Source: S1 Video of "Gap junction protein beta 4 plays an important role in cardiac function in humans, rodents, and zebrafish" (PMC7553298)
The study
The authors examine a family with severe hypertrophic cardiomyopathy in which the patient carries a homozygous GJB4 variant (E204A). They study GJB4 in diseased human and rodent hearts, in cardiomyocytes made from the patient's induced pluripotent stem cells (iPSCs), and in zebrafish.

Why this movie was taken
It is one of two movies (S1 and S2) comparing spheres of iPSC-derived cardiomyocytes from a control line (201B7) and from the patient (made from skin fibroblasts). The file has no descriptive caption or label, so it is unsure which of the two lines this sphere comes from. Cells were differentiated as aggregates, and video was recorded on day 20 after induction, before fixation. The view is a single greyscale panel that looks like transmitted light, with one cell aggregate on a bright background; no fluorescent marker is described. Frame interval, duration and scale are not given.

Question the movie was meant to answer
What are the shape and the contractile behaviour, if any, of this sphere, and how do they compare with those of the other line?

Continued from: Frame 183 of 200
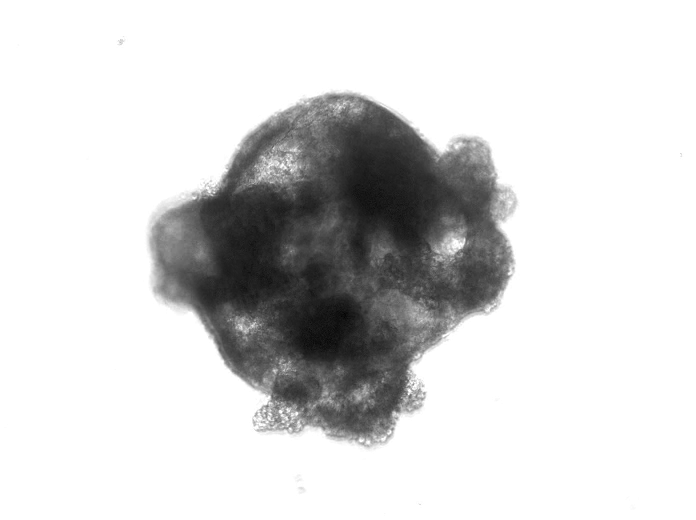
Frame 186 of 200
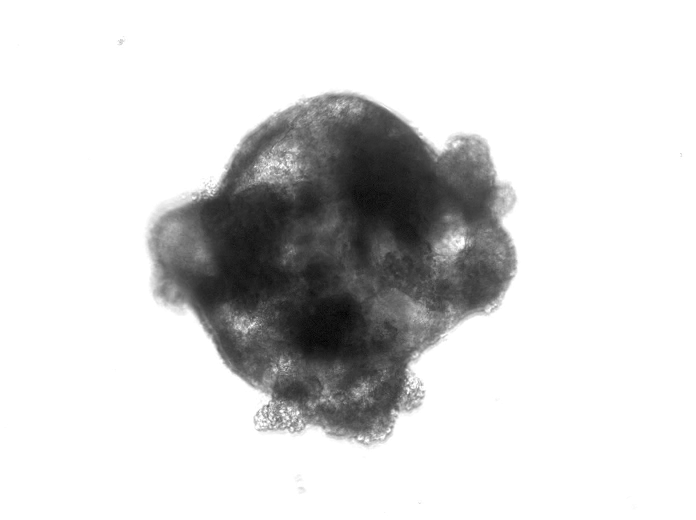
The muscle holds its fourth contraction through frame 184 and then begins to relax, again on the right. At 185 the right-hand lobe's wall starts to pale near the cleft, and by 186 it bulges outward, its bright window loses its crisp edge to fine creases, and the bud rises. The far left lobe has eased out slightly, while the loose lower cells and bottom edge remain drawn inward. Their lobe followed the right-hand lobe by almost a frame at onset and is again late to relax, while staying contracted for about as long. A delayed copy of similar length fits later-activated muscle somewhat better than slow passive creep, though mechanical delay is possible.

Relaxation starts about four frames after onset, as before, and the peak pull-in of the right-hand lobe is almost unchanged, so the early beat is not visibly weaker or abbreviated. An interval nearly a quarter shorter was probably still enough for channels to recover and calcium stores to refill, though small rate-dependent changes would be missed at this sampling. The variation therefore lies in when beats start, unless rest frames were dropped.

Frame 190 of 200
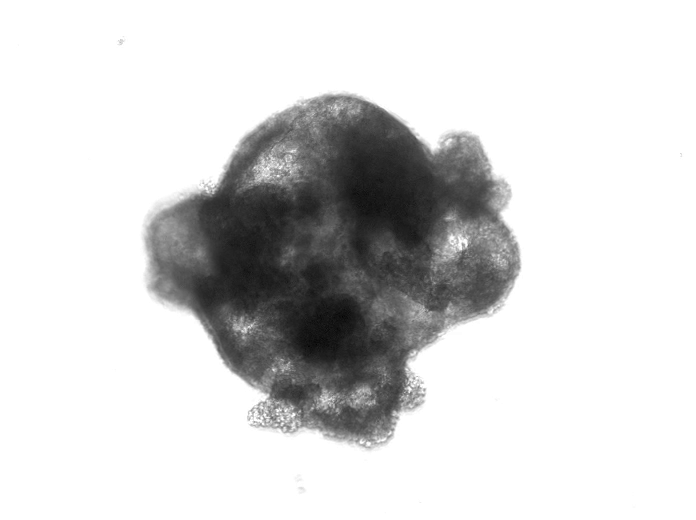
The muscle completes most of its fourth relaxation in the usual order. The right-hand lobe recoils fastest through frame 188: its wall bulges and pales, the creases resolve and the dark notch returns in its bright window, with little further change by 190. The bud rises toward the body and the far left lobe eases outward. The loose lower cells begin to move out around 187–188 and are nearly settled by 190, as two pale patches reopen in their lobe.

The notch returns about seven frames after onset, as in the earlier beats. In other cardiac tissue a shorter rest often shortens the next action potential, but no shortening of the contraction is detectable at this sampling. Calcium removal therefore probably kept pace despite the early start.

The lobes return close to their earlier resting shape. Even another interval of about 42 frames would put the next beat beyond the movie's end, so this recording probably cannot show whether the early beat was isolated or a lasting change in pace.

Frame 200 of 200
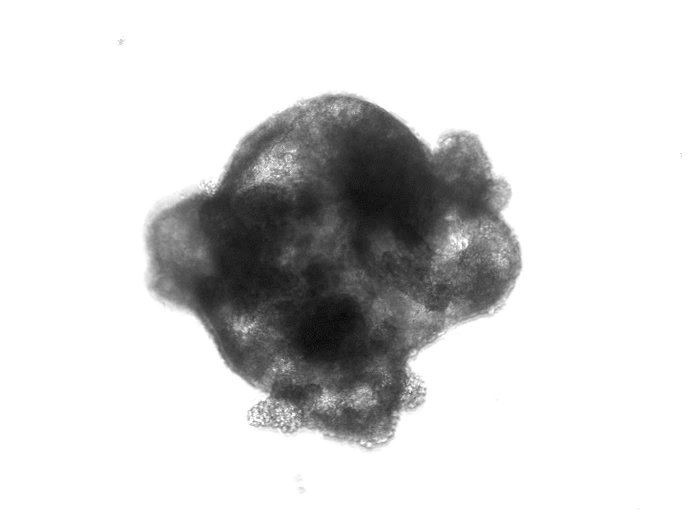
The muscle has finished its fourth relaxation and rests to the end of the movie, with no beat between frames 190 and 200. The whole sphere rocks slightly sideways and back, most clearly around frames 192 and 196, with the far left rim and lower lobe moving most. The right-hand lobe neither pulls in nor darkens, and its notched window stays open, so this is not a beat like the others. A small disturbance of a loosely held aggregate is the likeliest cause; a weak local twitch on the left cannot be excluded. The background specks stay fixed.

No second beat comes near frame 194, where the old 55-frame rhythm placed one, so the early beat replaced the expected one. The dominant pacemaker-like cells may have fired early, or a beat from elsewhere may have reset them; in paced iPSC-cardiomyocyte spheroids a stimulus late in the cycle shortens that cycle (PMC12900431). A separate, unreset pacemaker is less likely, unless the tissue was still refractory or conduction failed.

Overall, this lobed sphere made four similar beats at intervals of about 55, 55 and 42 frames. Mechanical coupling holds its parts together, but electrical coupling through gap junctions, the GJB4 effect and the line need calcium or voltage imaging and the companion movie.

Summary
This day-20 sphere contains spontaneously active cardiomyocytes. Pacemaker-like cells probably reach threshold and excite their neighbours; calcium rises, sarcomeres shorten, and calcium removal then allows recoil. The movie shows only the mechanical result.

Four full beats begin at about frames 29, 84, 139 and 181, at intervals of about 55, 55 and 42 frames. In each, both sides start within the same frame. The right-hand lobe pulls inward by about 2% of the sphere's width and darkens over two to three frames, the bud above swings down, the far left lobe moves inward, and the lower lobe follows almost a frame later. Relaxation starts on the right about four frames after onset, and most recoil is complete by seven or eight frames. The loose lower cells relax late, and slight settling follows, probably viscoelastic. The muscle then rests for most of each cycle.

The lobes return close to their starting shape (frames 1, 62, 117, 169), so the beats leave little lasting deformation. No contraction is visible before frame 29. A small sideways rocking near frames 192 and 196 is not a beat.

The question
The movie answers the question partly. Shape is clear from frame 1: the cells form a large, irregular body with dense masses, paler domes, several lobes and loose clusters, not a smooth sphere. Contraction is also clear: frames 29–37, 84–92, 139–146 and 181–190 show four similar beats, separated by long rests. Displacement is greatest in the right-hand lobe and bud, while the top of the large dome hardly moves. Timing is regular for two intervals, then one beat comes nearly a quarter early.

The comparison is not settled. The companion movie S2 shows two compact, dark aggregates joined end to end, beating steadily about every 21 frames. Neither file says which line it shows, and no time or size scale is given, so rates cannot be compared, and one sphere cannot represent its line. Neither the shape nor the rhythm can be attributed to E204A.

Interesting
1. The fourth beat starts about 13 frames early, and none follows near frame 194. The dominant pacemaker may have fired sooner, or another site may have reset it. I am confident of the frame interval, but not of the cause, since dropped frames could shorten it. The beat itself has the same size and length as the others. Longer, time-stamped voltage recordings would test this.

2. The right-hand lobe shrinks and darkens with every beat, but it does not lead: the far left rim moves at least as early. The lobe's wall probably contains muscle, with moderate confidence because internal tissue could pull it; the pacemaker site remains unlocated. Calcium mapping, troponin staining after fixation, or cutting the lobe free would decide.

3. The lower lobe darkens and pales about 0.8 frame after the right-hand lobe in all four beats, at onset and at relaxation, and stays contracted equally long. I am confident of the lag, less so of its cause. A delayed copy fits later activation somewhat better than slow passive tissue. Calcium imaging, with contraction blocked by blebbistatin, would separate conduction from mechanics, and pacing plus a gap junction blocker would test coupling.

